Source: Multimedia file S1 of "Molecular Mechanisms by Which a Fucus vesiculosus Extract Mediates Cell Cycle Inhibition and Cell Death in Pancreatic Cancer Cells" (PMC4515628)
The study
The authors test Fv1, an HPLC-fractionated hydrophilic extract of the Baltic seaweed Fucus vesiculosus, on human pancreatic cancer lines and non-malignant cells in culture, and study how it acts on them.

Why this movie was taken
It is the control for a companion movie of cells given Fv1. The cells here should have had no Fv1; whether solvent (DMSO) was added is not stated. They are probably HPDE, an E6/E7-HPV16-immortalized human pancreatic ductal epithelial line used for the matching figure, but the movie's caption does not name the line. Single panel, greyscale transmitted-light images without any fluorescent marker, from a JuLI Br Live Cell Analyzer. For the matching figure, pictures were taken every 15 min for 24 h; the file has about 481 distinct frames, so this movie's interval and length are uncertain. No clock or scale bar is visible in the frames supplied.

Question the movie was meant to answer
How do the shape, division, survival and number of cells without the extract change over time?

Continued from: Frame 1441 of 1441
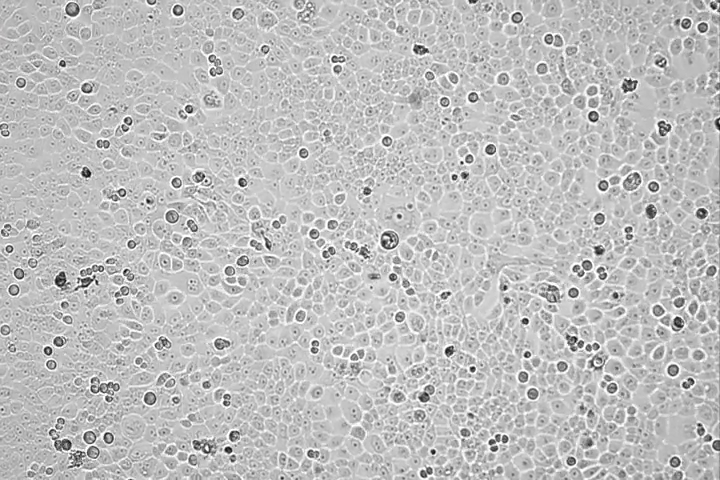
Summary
These epithelial cells, probably HPDE, grip the dish, crawl, join neighbours and divide. Times are frame numbers because the true interval is uncertain; each distinct picture spans three frames. At frame 1 they form sparse clusters and chains. Through frame 445, islands join and part repeatedly, probably because crawling outpaces junction strengthening. By frame 625 they form a broad patch, and by 1072 a packed cobblestone sheet around a large gap. Between about 445 and 1036 the right-hand sheet flows leftward by about a fifth of the field's width while lower-left cells stay put, so collective migration from the right edge adds to the crowding. The gap tears, shifts and largely fills by 1339, through crawling and flattening, with local division contributing later.

Mitosis can be followed from the start: cells round, often show a metaphase-like bar, split after about four to six pictures and usually respread (frames 7–37, 64–94 and 82–124). Division continues at near-confluence at 1441, consistent with E6/E7 loosening cell-cycle control, although no molecule was imaged. Some cells die throughout, some after long rounding, others collapsing directly from a flat state. One narrow opening remains.

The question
The movie answers this partly. Shape change is clear: scattered spindle and triangular cells (frame 1) become packed polygons (1072–1441), while dividing cells round and respread. Division is clear throughout, and followed mitoses keep a similar pace early (7–124) and in the packed sheet (1036–1054); the division rate per cell was not counted. Covered area rises from a little under half of the field at frame 1 to nearly all at 1441, but inflow from the right edge means this is not a proliferation rate. Most cells appear to survive, yet death occurs early (frame 85) and late (1129–1441). Without a death marker, apoptosis is an inference. If pictures were 15 min apart, usual rounding would last about 1–1.5 h and the movie about five days; squeezing it into 24 h would make mitosis only about 15 min, which seems too fast. In the companion movie, similar cells round and clump without filling the dish, which supports reading this file as the control; line, solvent and timing remain unconfirmed.

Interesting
1. Some mitoses are very slow or fail. One cell with a metaphase-like bar stays round for about 65 pictures (988–1195) before turning ragged; another pinches into three lobes and fuses back (1141–1180), and a giant cell cleaves into three at the end (1435–1441). In other cells HPV16 E6 impairs chromosome alignment and prolongs mitosis [PMC13288778], so chromosome errors are a plausible cause, and failed cleavage could produce the giant cells. The timing and lobes are sure, the cause is not. Test with H2B-fluorescent protein, a centrosome marker and single-cell tracking.

2. One vacuolated cell can be followed from frame 1 to 1441. Its single vacuole breaks up near 560, briefly returns, becomes mottled by about 620, swells into many vacuoles near 1020, then merges again. It could have macropinocytic or lysosomal swelling, or be a cell-in-cell structure, since a round body lies within it both early and around 1072. Persistence is sure, the nature of the vacuole is not. Test with dextran uptake, LysoTracker and two-colour mixed cultures.

3. Narrow cell bridges often break while broad fronts usually hold (445–805), but one narrow link formed near 510–520 held and widened, and the broad patch tore by 931. Survival may depend on whether neighbours arrive in time to share the pull. Confidence is moderate for the pattern, low for the mechanism. Test with traction-force microscopy, E-cadherin imaging and mild myosin inhibition.

